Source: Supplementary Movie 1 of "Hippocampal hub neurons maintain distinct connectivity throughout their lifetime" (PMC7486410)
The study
The authors use tamoxifen-induced genetic labelling in mice to mark, with GFP, the sparse GABA neurons born earliest in the embryo. They study these cells in hippocampal area CA1 of newborn and adult animals, using calcium imaging, patch clamp recording and anatomy.

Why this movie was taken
It belongs to the newborn experiments. Horizontal slices, 380 µm thick, containing intermediate/ventral CA1 were cut from 4 to 5 day old Dlx1/2(E7.5)-GFP pups or GFP-negative littermates (which one is shown is not stated). They were loaded with the calcium dye Fura2-AM and filmed by two-photon microscopy (20x objective, about 80 µm deep, 30-33 °C). Single greyscale panel; grey level is dye fluorescence. Under two-photon excitation Fura2 usually dims when calcium rises; the paper does not state the direction. Camera frames were typically 80-138 ms apart; this movie's exact interval, playback speed and scale are not given.

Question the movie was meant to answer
What spontaneous calcium activity, if any, do the loaded cells show, and how is it distributed over cells and time?

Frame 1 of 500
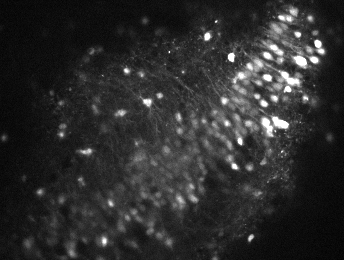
This is a slice of newborn CA1, where a young pyramidal cell network is being assembled alongside scattered GABA neurons. The pyramidal neurons form the dense curving band of elongated somata. Their thin, parallel processes, best seen beside the brightest part of the band, are probably apical dendrites running into stratum radiatum. The isolated cells outside the band, including one with several branching processes, are probably interneurons, though dye alone cannot establish this.

In other work at this age, intracellular chloride is high, so GABA often depolarizes neurons. Together with glutamate, it helps drive giant depolarizing potentials, brief events that recruit many cells and admit calcium through voltage-gated channels and NMDA receptors. Smaller groups coupled by gap junctions can also produce long calcium plateaus, and some early-born GABA neurons act as hubs. The recording asks whether cells here fire alone, in small groups or together.

For now, many somata have retained Fura2, which requires esterase activity and reasonably intact membranes. Their unequal brightness cannot be read as unequal activity, because loading, depth and possibly GFP contribute, and the brightest cells may be overloaded or unhealthy. A single frame sets only the baseline; calcium entry should probably appear later as transient dimming.

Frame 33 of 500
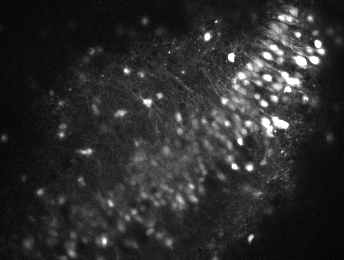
The CA1 network is recovering from calcium entry that happened before filming began, and at the end of this stretch it starts to take in calcium again. Pyramidal somata along the band brighten quickly at first and then level off by about frame 25 to 30, as Fura2 should when pumps and buffers bring calcium down after a burst. Scattered cells in stratum radiatum hold their brightness meanwhile, so a change of focus does not explain it.

One soma at the deep edge of the band, beside the dark gap, follows a different course. It sits at a low signal until about frame 17, with small sharp dips every 3 or 4 frames, then climbs steadily. The dips fall fast and return slowly, so this neuron was probably firing in short rhythmic bursts and then stopped.

At frame 32, and clearly at 33, moderately loaded band somata begin to dim together, by about 5% on average. A shared calcium rise is probably beginning, and the quiet before it fits the silent gaps of seconds seen between network bursts at this age.

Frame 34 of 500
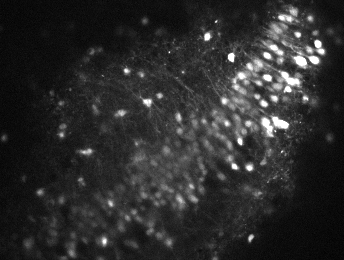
Many pyramidal neurons take in calcium together here, in the first network event of the recording. The dimming that appeared at frame 33 continues, and by 34 the responding somata are about halfway down. Moderately loaded cells in the middle and fainter stretches of the band change most, and the haze between them darkens a little. The branching cell and most other scattered cells hold their brightness, so neither a drop in excitation nor a focus shift explains it.

In other work, such a shared onset marks a giant depolarizing potential: depolarizing GABA and glutamate drive pyramidal cells to fire within a few hundred milliseconds, and calcium enters through voltage-gated and NMDA channels. That is probably what is happening, though the change is small and a slower, shared recovery would strengthen the reading.

The brightest somata look unchanged, but their signal is saturated, so they cannot be counted as silent. The deep-edge neuron beside the dark gap is still bright and has not yet joined. No leading cell can be identified.

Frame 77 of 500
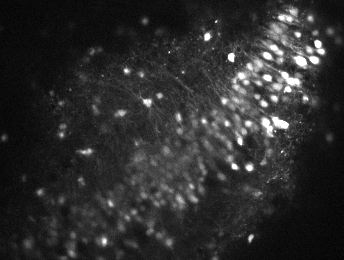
The first network event resolves, while one neuron keeps firing after the rest. Pyramidal somata finish dimming by about frame 36, by some 12% in the responding cells, and then brighten together: half the loss is regained by 44 and about 90% by 53. This fast fall and slow shared return is what calcium entry followed by pumping and buffering should produce, so the giant depolarizing potential reading of frame 34 is strengthened.

The deep-edge neuron beside the dark gap starts to dim at 35, just after the band. It is low by about 38, stays low with small rhythmic dips until about 50, then climbs back by about 65. The dips suggest that it went on firing in short bursts for a second or two, so its calcium was being renewed and not simply cleared slowly. The bright soma next to it also dips slightly with the band and recovers. That cell is near saturation and probably takes part too.

By 77 the band is beginning to dim again. Whether the edge cell is an interneuron or a deep pyramidal cell cannot be told here.

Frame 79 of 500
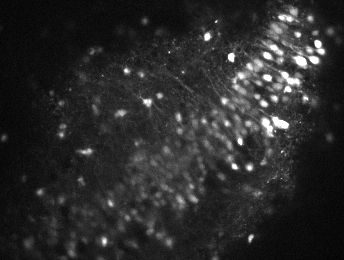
Pyramidal neurons take in calcium together again, in a second and stronger network event. Moderately loaded somata are already dimming at frame 77 and are about halfway down by 79, including cells near the radiatum edge and others close to the bright deep cluster. About 70% of the unsaturated band somata take part, against 44% in the first event. The haze between them falls too, probably because out-of-focus neurons and dendrites join in. Scattered radiatum cells stay bright, so loss of excitation or focus is unlikely.

The shared onset fits a giant depolarizing potential, with recurrent glutamate and depolarizing GABA recruiting the band, which had recovered almost fully since frame 34. The weakly loaded end dims about one frame, roughly 0.1 s, before the densely loaded end. Activity therefore probably crosses the band from that side, although no single initiating cell can be picked out.

The deep-edge neuron begins to dim only at 79, again a little behind the band. Saturated somata cannot be scored.

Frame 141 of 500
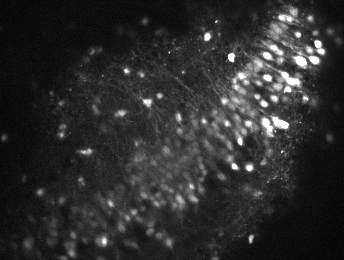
The band clears the calcium of the second event, while single cells and a small group fire on their own schedules. Pyramidal somata reach their lowest signal at about frame 81, regain half of it by 90 and nearly all by 111. The deep-edge neuron beside the dark gap is low by about 82 and stays there with small sharp dips every 3 to 6 frames until about 117, then climbs and is bright again by about 133. This episode is more than twice as long as its first, probably because it kept firing in rhythmic bursts at perhaps 2 to 3 Hz, and not because it cleared calcium slowly.

Other cells are less tied to the network. A bright soma toward the radiatum side of the dense stretch has a deep transient, lowest near 86 and recovered by about 120. A soma farther along the radiatum edge dims later, from about 85, and again at 128. About four band somata dim together at 128 to 133, a small-group event that the rest of the band does not join.

Both edge-cell episodes began just after a network onset, so network input probably recruits it. At 141 the band is starting to dim again.

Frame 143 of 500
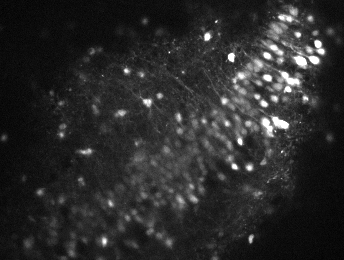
Pyramidal neurons across much of the band take in calcium together for a third time. Moderately loaded somata and the haze between them begin to dim at frame 141, are dimmer at 142 and about halfway down by 143, while scattered radiatum cells stay bright. About two thirds of the unsaturated band somata take part. Since the band had recovered after the second event, recurring giant depolarizing potentials become more likely. The events are 45 and 64 frames apart, roughly 4 to 9 s if this movie uses the typical camera interval, a plausible rhythm for such events at this age.

The weakly loaded end again dims about one frame before the densely loaded end, as it did at 79, so excitation probably enters or builds up on that side first.

The deep-edge neuron starts to dim at 143, a frame or so after most of the band. If network input recruits it, a full episode should follow. Fine processes in radiatum lose signal as well, as expected if calcium also enters dendrites.

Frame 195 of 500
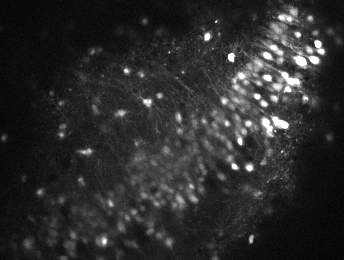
The third network event resolves, with the deep-edge neuron again firing on well after the band. Its Fura2 signal is low by about frame 147 and stays low with small dips every 2 to 5 frames until about 170, then climbs and is bright by about 185. This episode is shorter than the second but longer than the first. Most band somata recover sooner, half by 156 and about 90% by 180, so the differences between cells lie mainly in how long each keeps firing.

Two band cells show slower calcium states. At the weakly loaded end, one soma dims at the third event, falls further near 150 and then stays at about half its resting signal through 195, while its neighbours recover; this looks like a long calcium plateau. In the dense stretch, a soma that had been dim and flickering brightens from about 150 to 175, probably as calcium falls after prolonged firing.

An edge-cell episode has now followed all three network events, which favours shared synaptic drive. At 195 the band begins to dim again.

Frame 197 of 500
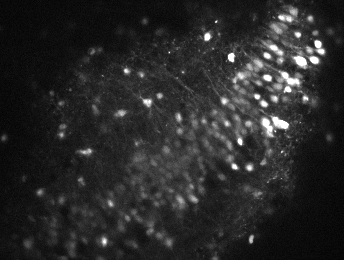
Pyramidal neurons along most of the band take in calcium together for a fourth time. Moderately loaded somata begin to dim at frame 195, drop sharply at 196 and are near their lowest by 197 to 198, the steepest onset so far. One at the radiatum edge falls strongly, and faint cells at the far, weakly loaded end fade too, so recruitment spans the visible band. Scattered radiatum cells hold their brightness, which argues against a general loss of excitation or focus.

The event comes about 53 frames after the third, between the earlier intervals of 45 and 64, so a recurring giant depolarizing potential becomes more likely. In other work, the pause after each burst partly reflects an afterhyperpolarization carried by calcium-activated and GABA-B-activated potassium currents (PMC5572250).

The weakly loaded end leads by about half a frame at most, less than before, so recruitment is closer to simultaneous this time. The deep-edge neuron starts to dim at 196 and is clearly lower at 197, and a full episode should follow. The dense-stretch soma that had recently brightened also begins to dim.

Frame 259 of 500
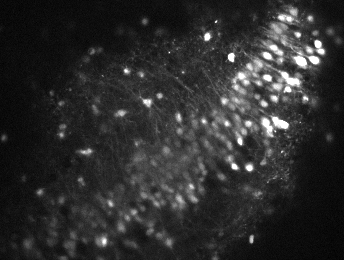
The deep-edge neuron goes through the fourth firing episode expected if network input recruits it. Its Fura2 signal is low by about frame 200, shows small sharp dips every few frames until about 229, then climbs and is bright again by 246 to 259. One episode after each of four network events makes shared synaptic drive the best explanation for its start, though its length is probably set by the cell's own repeated bursting.

Band pyramidal somata and the haze between them recover over the same period, half by about 208 and 90% by 229, as calcium is pumped out after a giant depolarizing potential. A few fire in between: one in the middle stretch dims again at about 212 and 236 without the band.

Two somata do not recover. The dense-stretch cell that began to dim at 197 falls to about half its signal by 210 and stays there through 259. The weak-end cell that dimmed at 143 is still low. The first fall began with a network event and neighbouring cells stay in focus, so both are probably long calcium plateaus, which in this mouse line occur beside giant depolarizing potentials (PMC4949683).

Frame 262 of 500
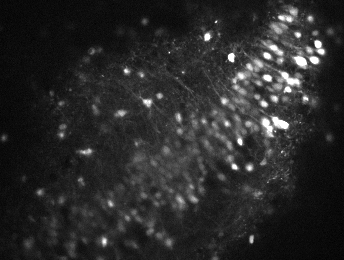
Pyramidal neurons along the band take in calcium together for a fifth time, 65 frames after the fourth event, and the recurring giant depolarizing potential remains the best explanation. Moderately loaded somata and the haze between them start dimming at frame 260, are halfway down by 261 and nearly at their lowest by 262 to 263, in both the densely and weakly loaded stretches. At the weak end, a soma touching a very bright cell loses much of its signal while that cell persists.

The weakly loaded end is again ahead, by somewhat less than a frame. The repeated direction suggests that excitation reaches or builds up in that part of the band first, although no single initiator can be seen.

The deep-edge neuron begins to fall at 261 and is clearly dimmer by 262, so it joins about a frame after the band and a full episode should follow. The bright soma beside it dips slightly, and as it is near saturation its true response may be larger. Radiatum scattered cells stay level while fine processes dim, which fits calcium entry into dendrites.

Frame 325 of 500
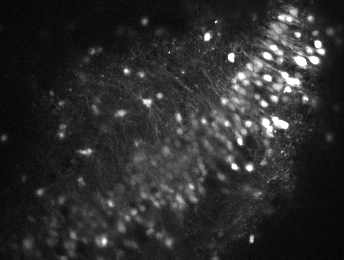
The band clears the calcium of the fifth event, and then a small group of its cells fires without the rest. Pyramidal somata regain half their signal by about frame 273 and 90% by 291, and at the weak end the soma touching the very bright cell returns. At about 303 to 310, roughly nine band somata, several in the dense stretch and two or three far along the band, dim again within a few frames of each other. A subset can thus become active together without igniting a band-wide giant depolarizing potential, as if excitation had stayed below the threshold for recruiting everyone.

The deep-edge neuron completes its fifth episode. It is low by about 266, keeps dipping every 2 to 5 frames until about 300, then climbs from 303 and is bright by about 320. It does not join the small group: it is brightening while those cells dim.

A faint, diffuse loss over radiatum and mid-band at 315 to 318 passes within a few frames, too brief for calcium clearance, and is probably a focus or excitation flicker. No new band-wide event is evident by 325.

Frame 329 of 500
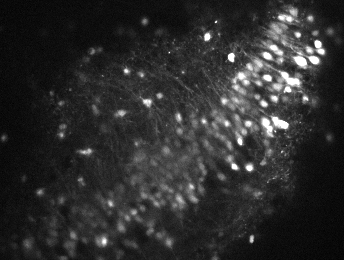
The pyramidal network is still at rest, with calcium low across the band. Between frames 325 and 329 the moderately loaded somata and the haze between them stay level, in the densely and weakly loaded stretches alike, and no group of cells falls together. The saturated somata and the scattered cells also hold steady.

The quiet has now lasted 68 frames since the fifth onset, slightly longer than the earlier longest interval of 65. Because the band had recovered from the fifth event well before this, recovery of calcium alone does not set the moment of the next burst. In other work, giant depolarizing potentials arise in a probabilistic way once local excitability reaches a threshold (PMC5572250), so such overshoots are expected.

The deep-edge neuron is bright and unchanged, and so is the soma beside it. It has rested in this state for only about ten frames since its last episode. If it follows the network again, its next fall should come just after the next band-wide onset, not before it.

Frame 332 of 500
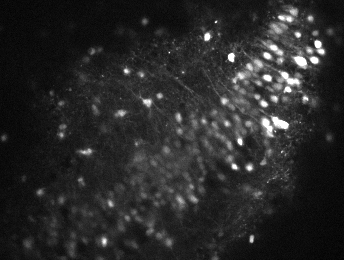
The pyramidal network goes through its sixth shared calcium rise, as convincing as the earlier ones. Moderately loaded somata dim slightly at frame 330, are halfway down at 331 and close to their lowest by 332. One beside the bright deep cluster fades strongly, as do several near the radiatum edge and many at the weak end, where the soma touching the very bright cell loses its signal again. About 70% of the unsaturated band somata take part, about 70 frames after the fifth event, the longest interval so far.

The build-up over two to three frames fits recurrent glutamate and depolarizing GABA recruiting the band in a giant depolarizing potential. This time the two ends of the band fall almost together, so the earlier lead of the weakly loaded end is not fixed. Scattered radiatum cells hold steady, arguing against lost excitation or focus.

The deep-edge neuron begins to fall at 332, about a frame after the band, and the near-saturated soma beside it dips slightly. A further episode in the edge cell should follow.

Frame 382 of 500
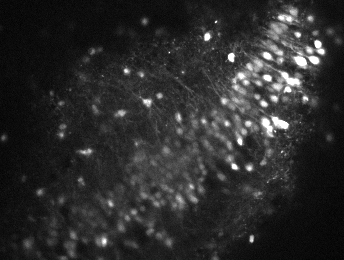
The band recovers from the sixth event, but the deep-edge neuron stays active for most of the interval. Its Fura2 signal is low by about frame 336 and remains low, with small sharp dips every 3 to 6 frames, until about 373. It is only about halfway back by 382, so this is its longest firing episode so far. Rhythmic bursting, and not slow pumping, probably keeps its calcium up.

Most pyramidal somata clear calcium sooner: half of the shared loss is regained by about 346, and the soma beside the bright deep cluster is well on its way back by 349. Cells near the radiatum edge and the one touching the very bright weak-end cell also recover.

One bright soma toward the radiatum side has a much larger and later transient. It falls from about 334, is lowest near 362 at a third of its resting signal, and has regained over half by 382, so a prolonged calcium rise fits better than loss of focus. The weak-end plateau cell begins to recover at last. At 382 the band starts to dim again.

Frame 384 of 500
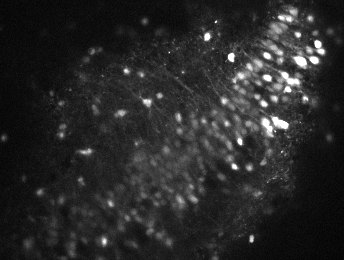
The pyramidal network goes through a seventh shared calcium rise. Moderately loaded somata and the haze between them begin to dim at frame 382, are halfway down at 383 and lower still at 384: the soma beside the bright deep cluster drops strongly, as in the sixth event, several near the radiatum edge fade, and at the weak end the one touching the very bright cell loses its signal again. The repeated involvement of these cells fits recurring recruitment of the band in a giant depolarizing potential.

This onset comes about 52 frames after the sixth, so the longer recent intervals were not a steady slowing. Variable recovery of excitability and chance firing could set such an irregular rhythm.

The deep-edge neuron is caught only halfway through its recovery from the sixth event and is pushed down again at 384, so it can be recruited before its calcium has cleared. Recruitment is not perfectly synchronous: a soma close to the deep cluster is still near its resting signal at 384 and stands out beside its fading neighbour.

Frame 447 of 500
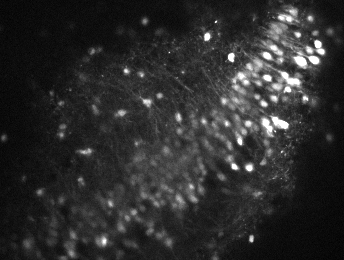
The seventh network event resolves, and most of this interval is quiet apart from small groups. Pyramidal somata reach their lowest signal at about frame 386, regain half by 396 and 90% by 418. The soma close to the deep cluster that was spared at 384 dims only at 386 to 388 and recovers later than the cell beside it, so recruitment can differ by several frames between neighbours.

The deep-edge neuron stays low only until about 398, is halfway back near 407 and bright by about 419. This episode is as short as its first, probably because it began when the cell had hardly rested. Since about 420 the neuron has been bright and free of dips, its longest rest so far.

At about 434 to 440 four or five somata, mostly at the far end of the dense stretch with one near the weak end, dim within a few frames without the rest of the band. One faint cell on the deep side dims at about 440 and stays dim. No band-wide event occurs by 447, about 64 frames after the last onset.

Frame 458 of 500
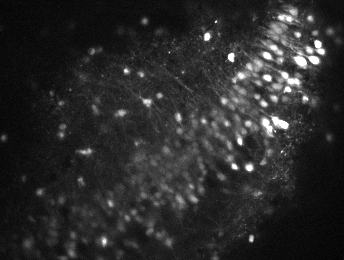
The pyramidal network goes through its eighth shared calcium rise. Most of the band holds its resting Fura2 signal until about frame 456, begins to dim at 457 and falls clearly by 458. Moderately loaded somata dim together in the middle and weakly loaded stretches, and the haze between them thins. At the weak end, the soma touching the very bright cell loses much of its signal, as in earlier events, so much the same cells are recruited again. Scattered radiatum cells hold steady, arguing against lost excitation or focus.

The onset comes about 75 frames after the seventh, the longest interval yet. With 52 frames before that, it fits an irregular giant depolarizing potential rhythm, in which recovery probably permits each burst but chance firing triggers it.

A few cells move earlier. One bright soma in the dense stretch drops at about 450, and the near-saturated soma beside the edge neuron sags slightly from about 447 to 453. These could be small precursors, but nothing shows that they started the event. The deep-edge neuron is still fully bright at 458.

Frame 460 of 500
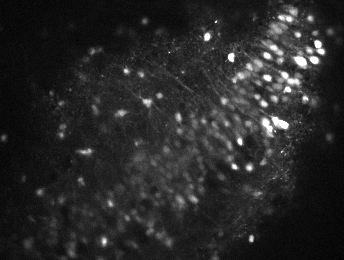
The pyramidal network is still building its eighth shared calcium rise, now extending fully into the densely loaded stretch. The soma beside the bright deep cluster dims at frame 459 and again at 460, along with moderately loaded neighbours, several mid-band somata near the gap and the surrounding haze. The rise takes about four frames from 457, probably a few hundred milliseconds, as expected if recurrent glutamate and depolarizing GABA keep cells firing while calcium accumulates. About 80% of the unsaturated band somata take part, the widest recruitment so far.

The weakly loaded end falls about one frame before the dense end, as in the second and third events. Excitation therefore probably travels along the band, or builds up first at that end, although the frame rate is too coarse to trace a wave cell by cell.

The deep-edge neuron begins to dim at 459 and is clearly lower at 460, a frame behind most of the band. The near-saturated soma beside it falls as well, more than in any earlier event. A further episode in the edge cell should follow.

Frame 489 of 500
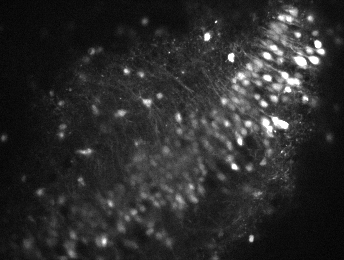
The band clears the calcium of the eighth event while the deep-edge neuron keeps firing. Its Fura2 signal is low by about frame 464 and stays there through 489, with small sharp dips every 2 to 5 frames, so it is probably still bursting at perhaps 2 to 3 Hz. It has now followed all eight network events. About 30 frames after onset it shows no recovery, whereas after the seventh event it was well on its way back by this delay. It had rested far longer before this event, which may have allowed a longer episode.

Pyramidal calcium falls sooner: the responding somata, lowest at about 462, regain half their signal by 472 and about 90% by 489. The soma touching the very bright weak-end cell is back, as are cells near the radiatum edge and beside the deep cluster. The near-saturated soma beside the edge neuron, which dipped with the band, also recovers.

One soma in the dense stretch that dimmed at the fourth event remains dim, so its state is not reset by the network events. No ninth event is evident.

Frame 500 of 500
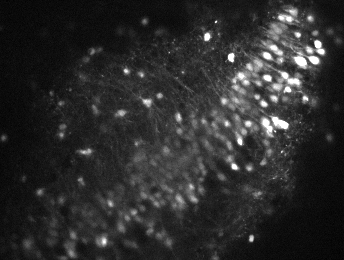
The network spends the last frames without a band-wide event, but not in complete silence. The deep-edge neuron's Fura2 signal stays low, still dipping every few frames, and a small rise in the last four frames is no larger than its usual flicker. Over 40 frames after onset it is probably still bursting, and the movie ends before it recovers.

Most pyramidal somata and the haze between them are level, so their calcium has settled. At about 494 to 500, however, three or four band somata dim within a few frames of each other, mostly in the dense stretch with one near the weak end. Such small groups show again that local activity need not ignite the whole band. No ninth shared event is overdue, since earlier intervals were about 45 to 75 frames.

Overall, activity takes three forms: eight band-wide events, most likely giant depolarizing potentials, about 60 frames apart; smaller or single-cell events between them; and long or rhythmic calcium states in a few cells. Most scattered radiatum cells stay silent. The dye cannot identify early-born GABA neurons.

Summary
The newborn CA1 network alternates between quiet and brief shared calcium rises, seen as dimming of Fura2. Pyramidal somata and the haze between them reach half of their fall at about frames 34, 79, 143, 196, 261, 331, 383 and 459, intervals of 45 to 76 frames, roughly 4 to 10 s at the typical camera rate. Filming begins during recovery from an earlier rise. Each onset takes two to four frames, and half the signal returns in 10 to 15 frames. About 44% of unsaturated band somata take part in the first event and 63 to 80% in the others.

These are most likely giant depolarizing potentials. In other work at this age, glutamate and depolarizing GABA recruit neurons together, calcium enters through voltage-gated and NMDA channels, and potassium currents help end the burst (PMC5572250).

A deep-edge neuron beside the dark gap joins a frame or so after each onset and stays low for about 18 to 46 frames, with rhythmic dips that suggest continued bursting. It has not recovered at frame 500.

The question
The movie answers this well. The loaded cells show recurrent, mainly shared activity confined largely to the pyramidal band. The best evidence is the shared fast falls at 77–80, 141–144, 195–198, 260–263, 330–332, 382–385 and 457–461 with slow shared recoveries; the event at 32–35 is smaller. Scattered radiatum cells stay level and the tissue does not shift at these moments, so focus or excitation changes are unlikely causes. In the second, third, fifth and eighth events the weakly loaded end leads the dense end by about one frame; in the sixth they fall together. No initiating cell is visible.

Activity is not only shared. Small groups of about three to nine band somata dim at about 128–133, 303–310, 434–440 and 494–500, and some cells fire alone. Saturated cells can hide responses, Fura2's direction is inferred from the fast falls and slow returns, and cell identity cannot be established.

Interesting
The deep-edge neuron's episodes lengthened with prior rest. Counting rest from the start of its previous recovery, the two shortest rests (about 6 and 15 frames) preceded episodes of 19 and 18 frames, rests of 24 to 30 frames preceded 28 to 46, and the longest (57) preceded one still running after 41. Recovery of a slow current or transmitter stores could explain this. Seven complete episodes make the trend fairly secure for this cell, but its cause is unknown. Cell-attached recording with imaging would test it.

A few band somata entered long low-signal states: one from 143 to about 380, one from 197 to the end, and one from 334 with recovery beginning near 366. Two began at or just after a network event, and neighbouring cells stayed in focus, so long calcium plateaus are likely. In CA3 of the same mouse line, neonatal cells can join plateau assemblies, giant depolarizing potentials, both or neither (PMC4949683). Gap-junction blockers and paired recordings would test this.

The weakly loaded end often led. Whether this is the side nearer CA3, from which these events often spread, cannot be told. Faster imaging, or a cut between CA3 and CA1, would separate propagation from local build-up.

